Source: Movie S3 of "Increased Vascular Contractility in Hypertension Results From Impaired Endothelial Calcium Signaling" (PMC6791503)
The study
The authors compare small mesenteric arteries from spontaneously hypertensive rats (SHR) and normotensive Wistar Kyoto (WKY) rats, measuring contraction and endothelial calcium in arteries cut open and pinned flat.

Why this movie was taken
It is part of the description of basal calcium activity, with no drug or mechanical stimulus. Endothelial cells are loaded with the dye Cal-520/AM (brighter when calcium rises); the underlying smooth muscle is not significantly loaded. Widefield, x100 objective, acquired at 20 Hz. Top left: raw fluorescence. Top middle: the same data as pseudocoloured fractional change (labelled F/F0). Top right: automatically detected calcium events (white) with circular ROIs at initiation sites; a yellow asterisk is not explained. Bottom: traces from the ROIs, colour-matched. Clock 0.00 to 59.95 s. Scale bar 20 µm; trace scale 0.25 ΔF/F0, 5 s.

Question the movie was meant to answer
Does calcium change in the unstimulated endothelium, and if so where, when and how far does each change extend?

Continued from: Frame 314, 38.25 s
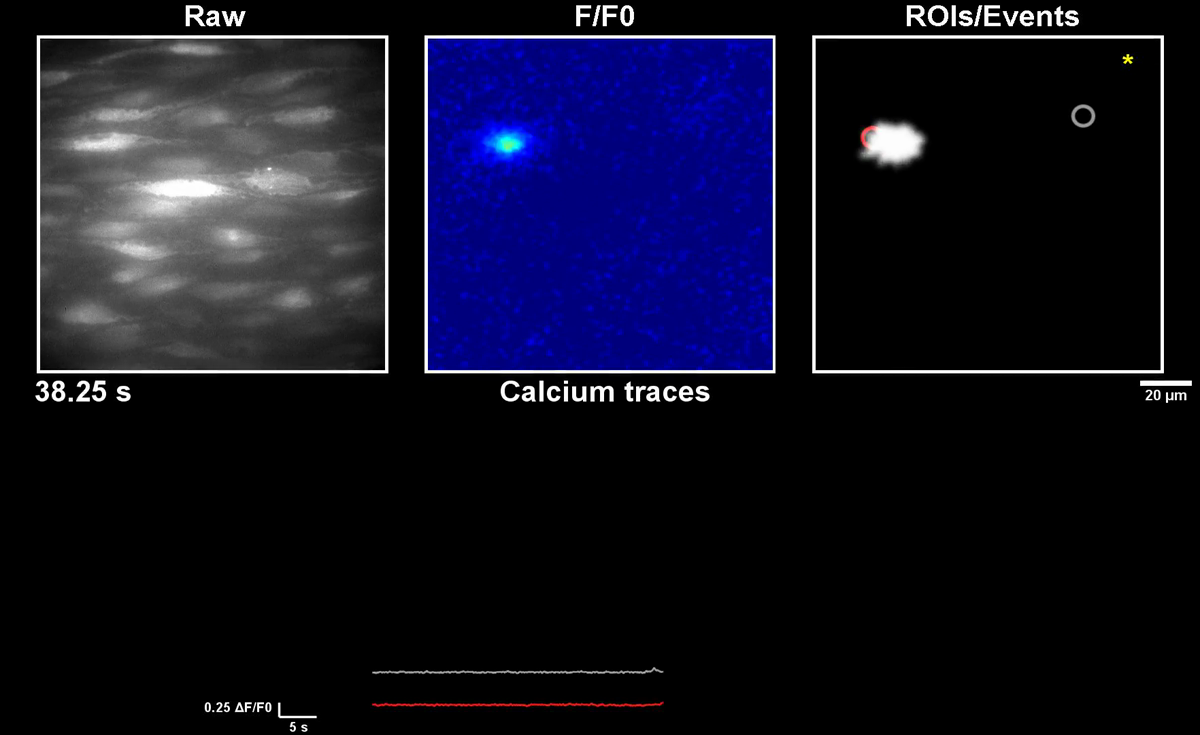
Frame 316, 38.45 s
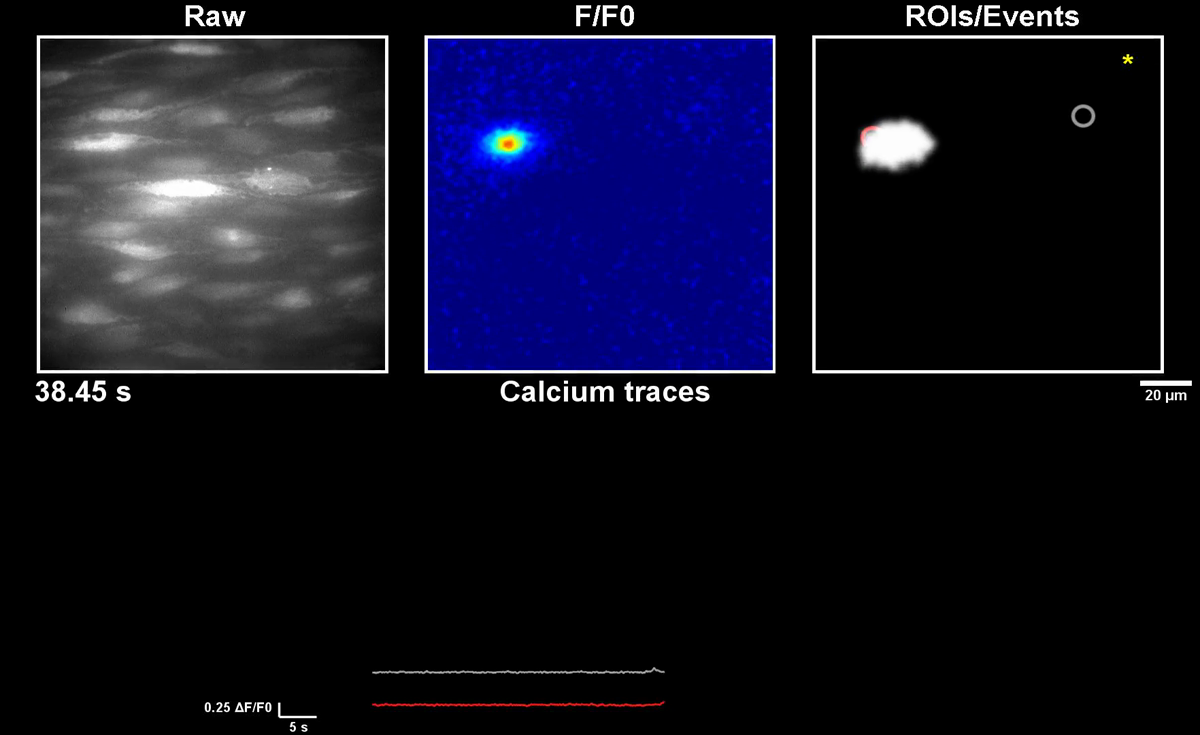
The third microdomain is still taking on calcium faster than pumps and buffers remove it, so its channels have not yet shut down. The Cal-520 peak climbs steadily through 38.35 s to its highest level so far at 38.45 s, about 1.4 s after the rise began. The rise alone has already lasted about as long as the whole event at the second site, which suggests a larger channel cluster, or one that keeps re-exciting itself.

The core stays fixed in place and about 12 by 9 µm at half its height, with calcium falling off steeply along the cell. Such a gradient fits a local source feeding diffusion better than release throughout the cell. The detected area lengthens to about 31 µm, but a brightening fixed peak would push more of its flanks over threshold anyway, so this growth does not show a wave.

The ROI lies on the flank, so its trace rises only slightly. The two earlier sites and the rest of the sheet stay quiet, with no visible recruitment of distant cells.

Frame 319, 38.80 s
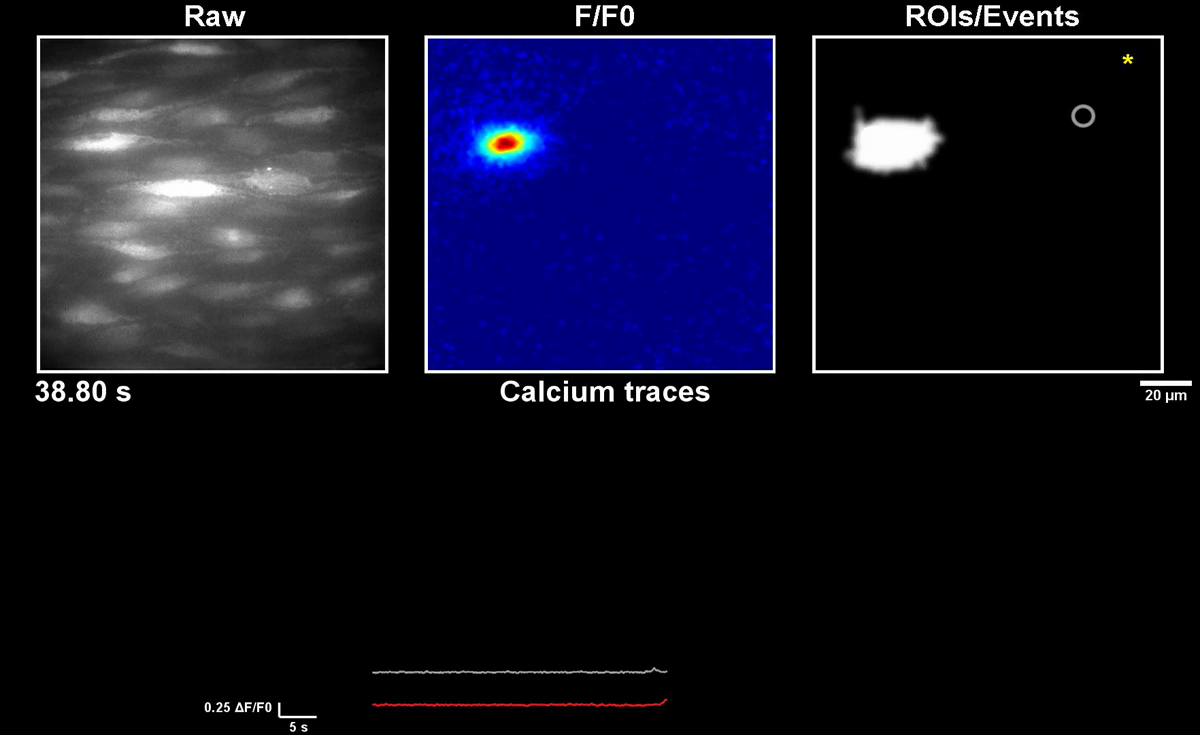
The third microdomain is reaching its crest about 1.8 s after its rise began: supply still exceeds removal, but only just, so channels are probably closing. The exponential climb has broken. The Cal-520 peak gains about a quarter over the last 0.35 s, where the same time earlier more than doubled it, and it stays just below the top of the F/F0 scale, so this slowing is real and not hidden by the display. Inhibition of the channels by the calcium around them, partial depletion of the local store, or stronger pumping would each produce it.

Calcium also rises further out along the cell axis: the detected area lengthens from about 31 to 38 µm, while the region above half of the peak lengthens from 12 to 15 µm and hardly widens. Diffusion guided by the long, narrow cell would produce this shape, and there is no separate crest, so a regenerative wave is still not needed. The detected area extends past the cell's bright body, but the half-height region lies inside it, so entry into a neighbour remains unproven.

The ROI is now fully covered and its trace climbs to about 0.1 ΔF/F0, still on the flank. Both other sites stay quiet.

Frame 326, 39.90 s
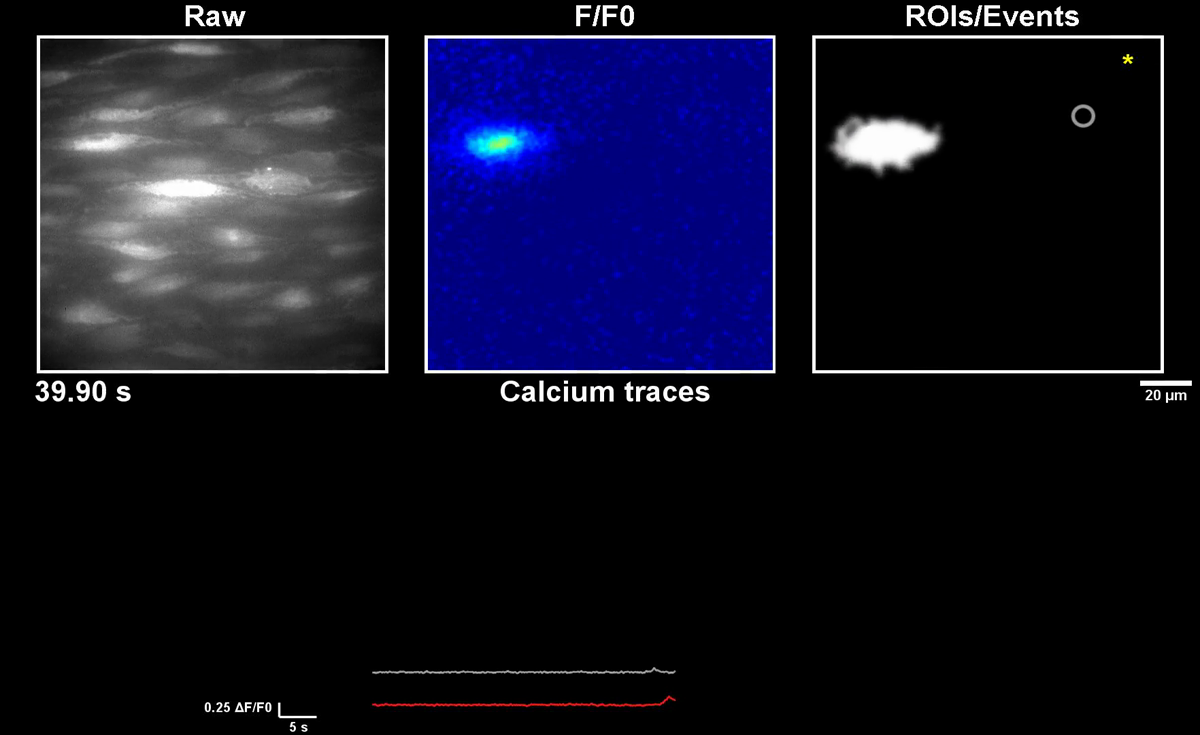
The third microdomain passes its peak at about 38.9 s: removal and outward diffusion of calcium now exceed supply, so most of its channels have probably closed. The Cal-520 core stays near the top of the scale until about 39.1 s, shrinks through 39.4 s and is only around mid-scale by 39.90 s. If these are IP3 receptors, inhibition by the calcium they released or partial local store depletion could end the event; if entry channels, calcium-dependent inactivation could.

While the core dims, the detected area reaches about 43 µm along the cell axis, and the region above half of the peak lengthens from 15 to 21 µm without widening. The ROI trace also crests at about 39.1 s, slightly after the core, and has since lost roughly a third of its height, as expected when calcium spreads from a fixed source to its flanks. The remaining peak sits about 3 µm further from the second site than when it was climbing, which may reflect uneven clearance, later-closing channels, or calcium filling the rest of the cell.

Neither of the other sites responds, so even this larger event does not visibly recruit distant cells.

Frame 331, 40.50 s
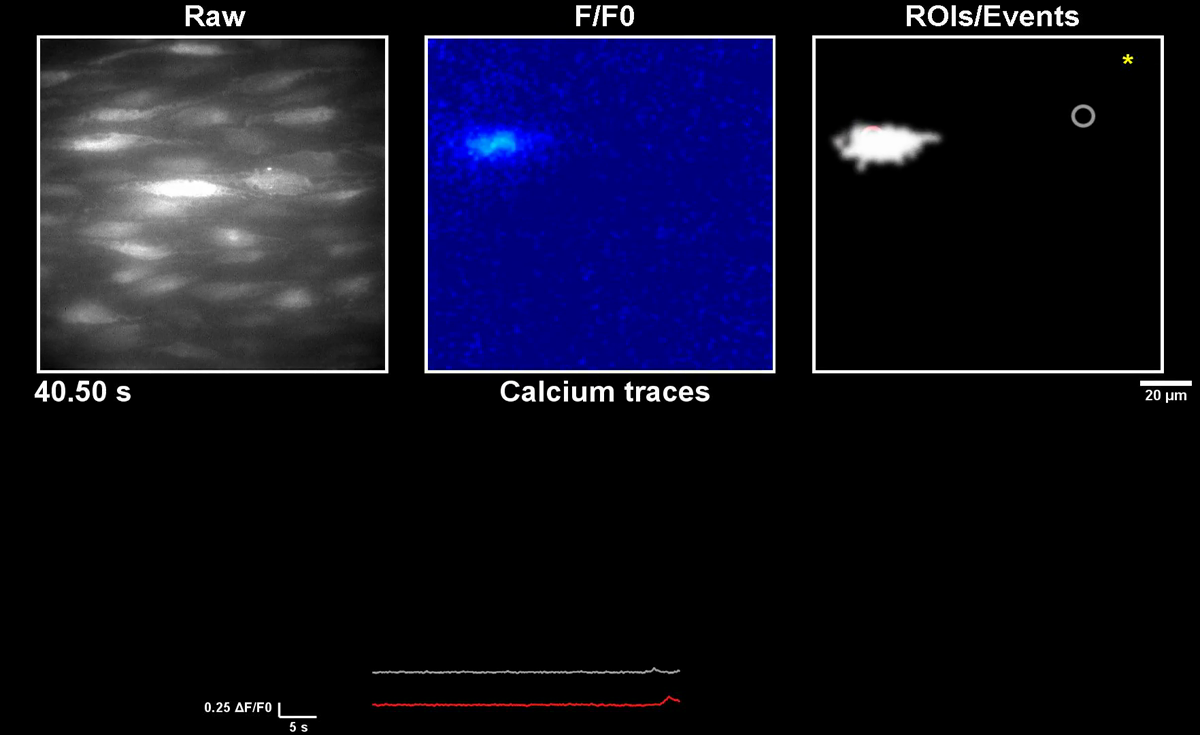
The third microdomain is now in its recovery phase: its channels have probably mostly closed, and pumps and diffusion are dispersing the calcium that remains. The Cal-520 core fades smoothly from about mid-scale to just under a third of it by 40.50 s, with no rebound to suggest a second opening. It decays as a single exponential with a time constant of about 1.2 s, some three times slower than the rise, as expected when release loads the cytosol and SERCA and plasma-membrane pumps then clear it. Binding by the dye itself may also slow this decline.

The detected area narrows from about 23 to 19 µm, uncovering the edge of the ROI, yet stays just over 40 µm long. The core loses contrast faster than the flanks, which fits calcium evening out along the cell axis from a source no longer being refilled. The ROI trace is falling but still above baseline.

Both other sites remain quiet; for the repeating site, 4 s since its last onset is within its usual interval.

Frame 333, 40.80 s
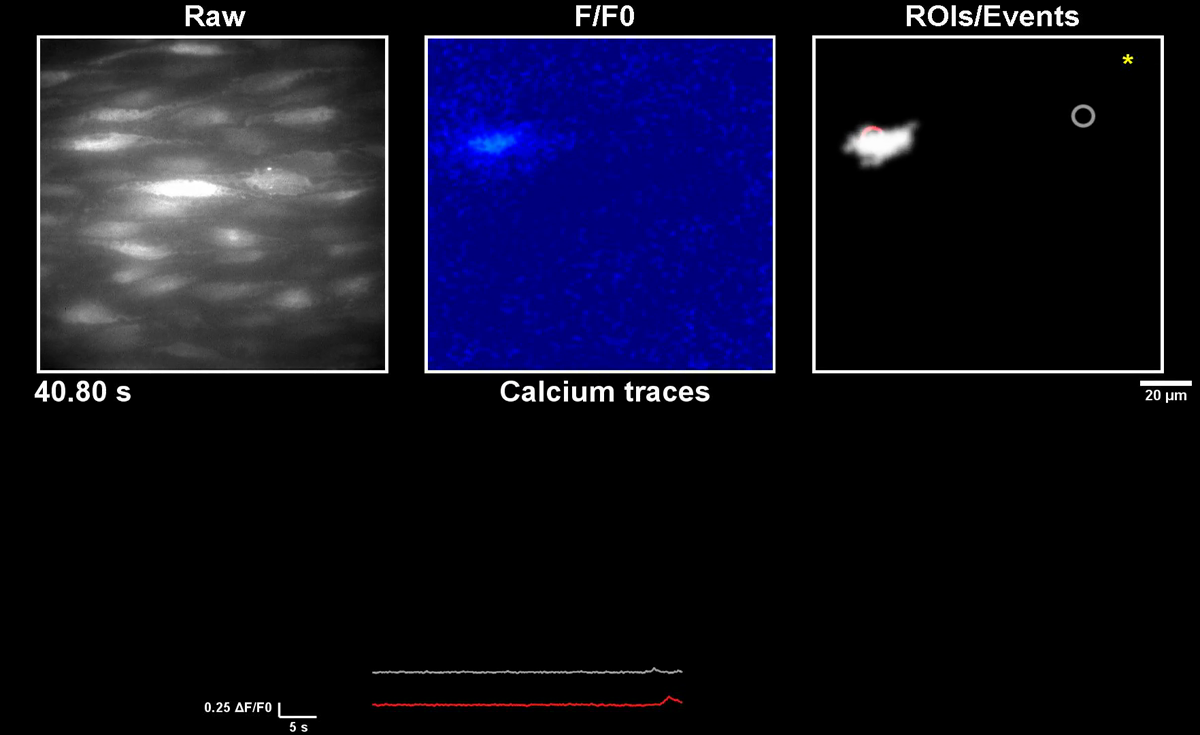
The third microdomain keeps clearing calcium at an unchanged rate. The core's Cal-520 signal slips from just under a third to less than a quarter of the scale within 0.3 s, on the same exponential decline as before and without a rebound. Over the same time the detected area, which had held just over 40 µm, shortens to roughly 30 µm, losing more at the end toward the second site and uncovering more of the ROI.

Calcium is probably not retracting toward its source. As a smooth, low profile decays, its shallow ends drop below detection first, and F/F0 still shows a faint haze beyond the detected end. The brightest part also no longer lies at the original source: it has slid some 6 µm along the cell toward the ROI since the climb, so calcium is probably evening out over the cell, or clearing more slowly at that end. All this fits SERCA and plasma-membrane pumps working on leftover calcium rather than renewed release.

The ROI trace keeps falling toward baseline. The other two sites remain quiet; at just over 4 s since its last onset, the repeating site's pause is still within its earlier range.

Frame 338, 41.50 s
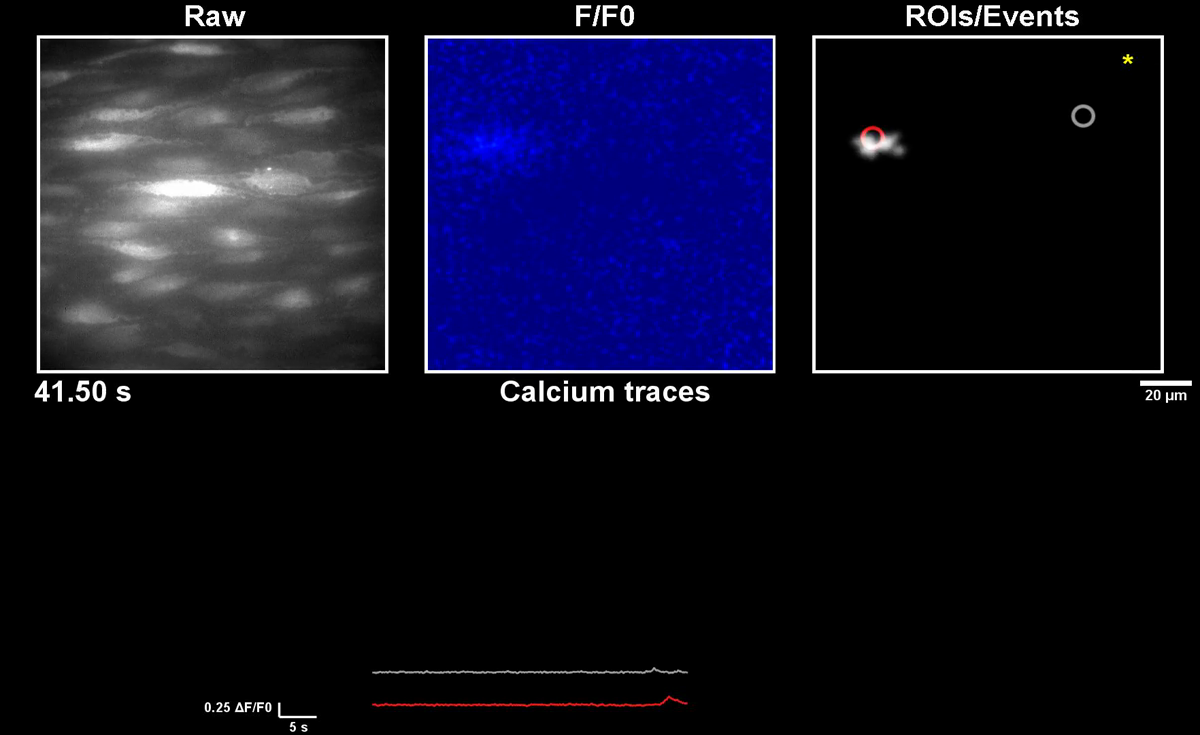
The third microdomain has nearly cleared its calcium, and the sharp gradient that marked its source has disappeared. The Cal-520 core fades without a rebound from under a quarter of the F/F0 scale at 40.80 s into a faint, broad haze by 41.50 s. The detected area shrinks from about 30 to 20 µm long, drawing in from both ends. A low, broad profile that keeps falling fits leftover calcium being removed by SERCA and plasma-membrane pumps; channels left open would have kept a sharp peak.

The event has now lasted about 4.5 s: nearly 2 s of rise and a longer decay. Such a slow tail could prolong local eNOS or calcium-activated potassium channel activity, but neither is measured here.

The ROI trace is close to baseline. The second site stays undetected, and the repeating site has not fired since its onset at about 36.5 s. That 5 s gap is long for this site, though shorter than the pause before its event at 30.95 s.

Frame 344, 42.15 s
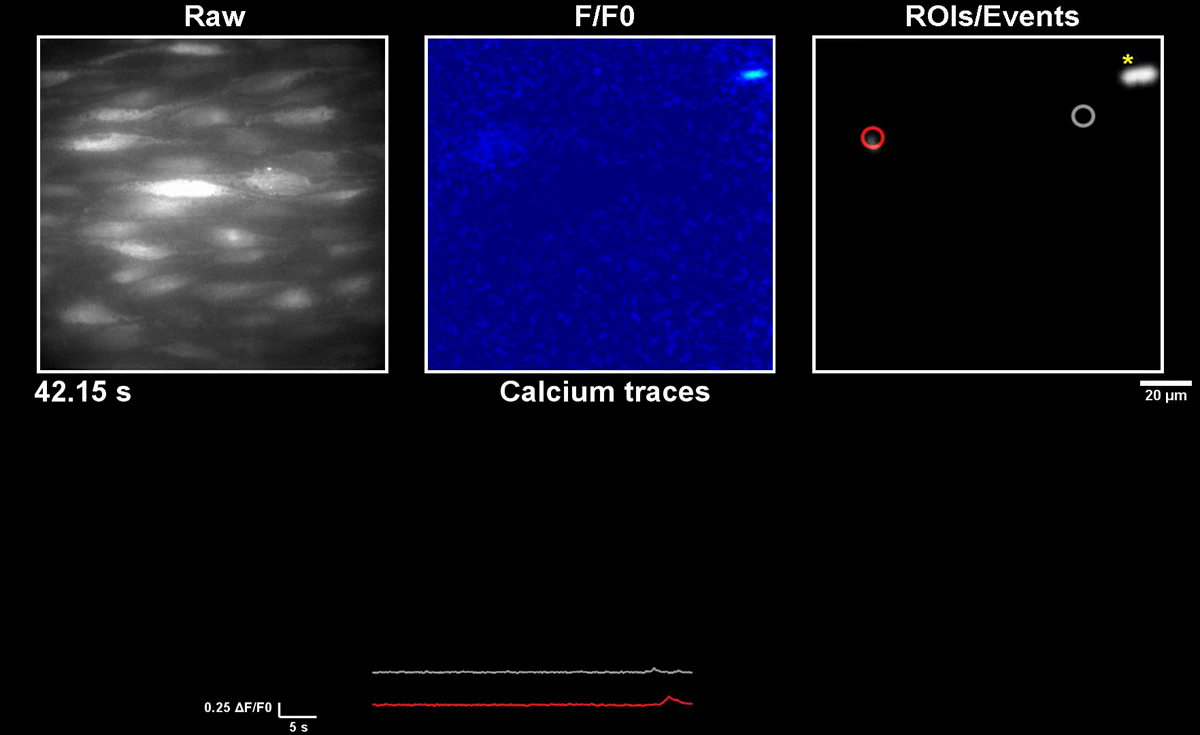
The repeating microdomain fires again about 5.3 s after its previous onset, so its longer pause was not a shutdown. Cal-520 is just starting up there by 41.75 s and clearly raised by 41.95 s, then brightens to its usual full height as the detected area lengthens from roughly 11 to 15 µm along the cell axis by 42.15 s. A rise completed within about 0.4 s suggests near-synchronous opening of a compact channel cluster, unlike the third site's build-up of nearly 2 s, with diffusion or a few neighbouring channels adding the later length. The return to full height after the two weak events near 31 and 35 s shows that whatever reduced them was temporary. Its intervals now range from about 2 to nearly 6 s, which suits a recovery period followed by chance triggering better than a clock.

The third microdomain has almost finished clearing: its detected area breaks up into a speck at the ROI, leaving a faint F/F0 haze about 5 s after onset. The second site remains quiet, but it previously followed the repeating site by up to 0.6 s, so it is too early to exclude coupling.

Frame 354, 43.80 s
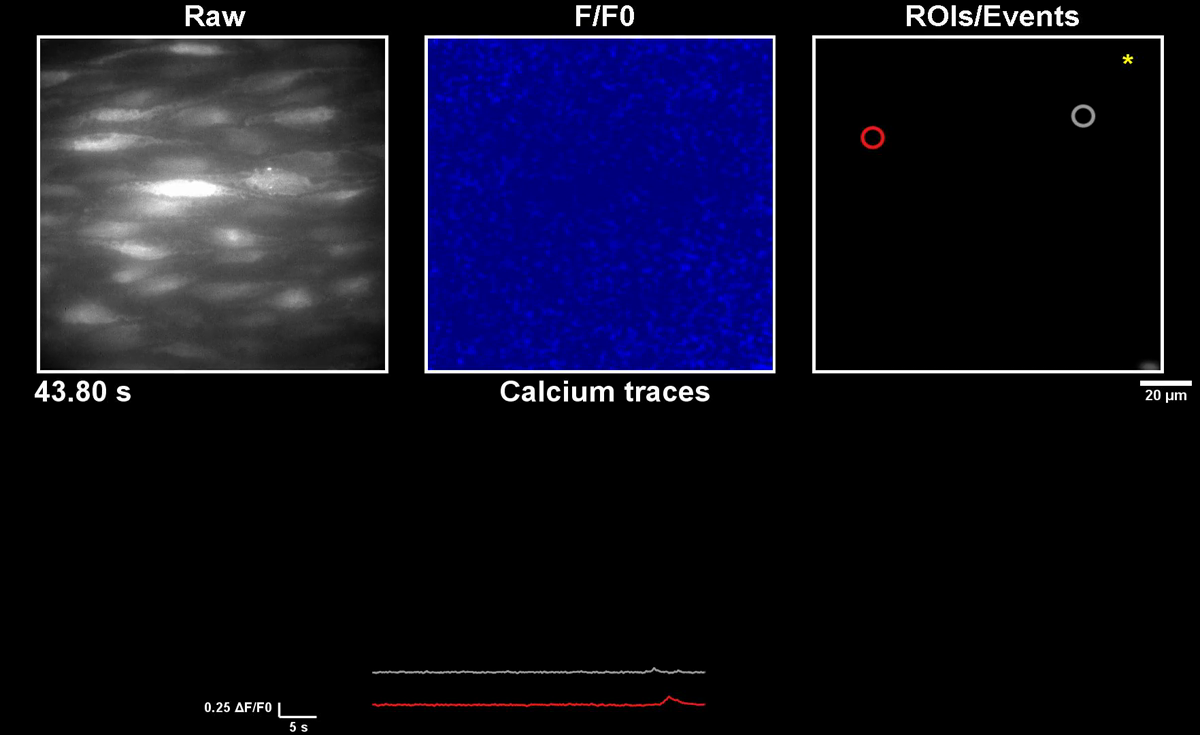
The repeating microdomain ends its event quickly, and the visible sheet returns almost entirely to rest. Its compact Cal-520 peak collapses into a weak, irregular haze by 42.50 s, the last detected remnant lies a few micrometres toward the field edge at 42.65 s, and nothing is detected by 42.90 s. Its decline, with a time constant near 0.3 s, is about four times faster than the third site's. Once the channels close, a small, local calcium load probably dilutes quickly into the surrounding cytosol. The third microdomain's larger load filled much of its cell's length, leaving little gradient for further dilution, so pumps probably had to finish the job. Its haze sinks into noise only between about 42.9 and 43.7 s, some 6 s after onset.

The second site stays silent for more than 1.5 s after this firing, well beyond the earlier 0.6 s lag, which favours coincidence over coupling.

At 43.80 s a faint detection appears at the opposite corner on the same side, where mottling was earlier called noise. F/F0 barely rises there, so it may be a new event starting partly outside the field, or noise again.

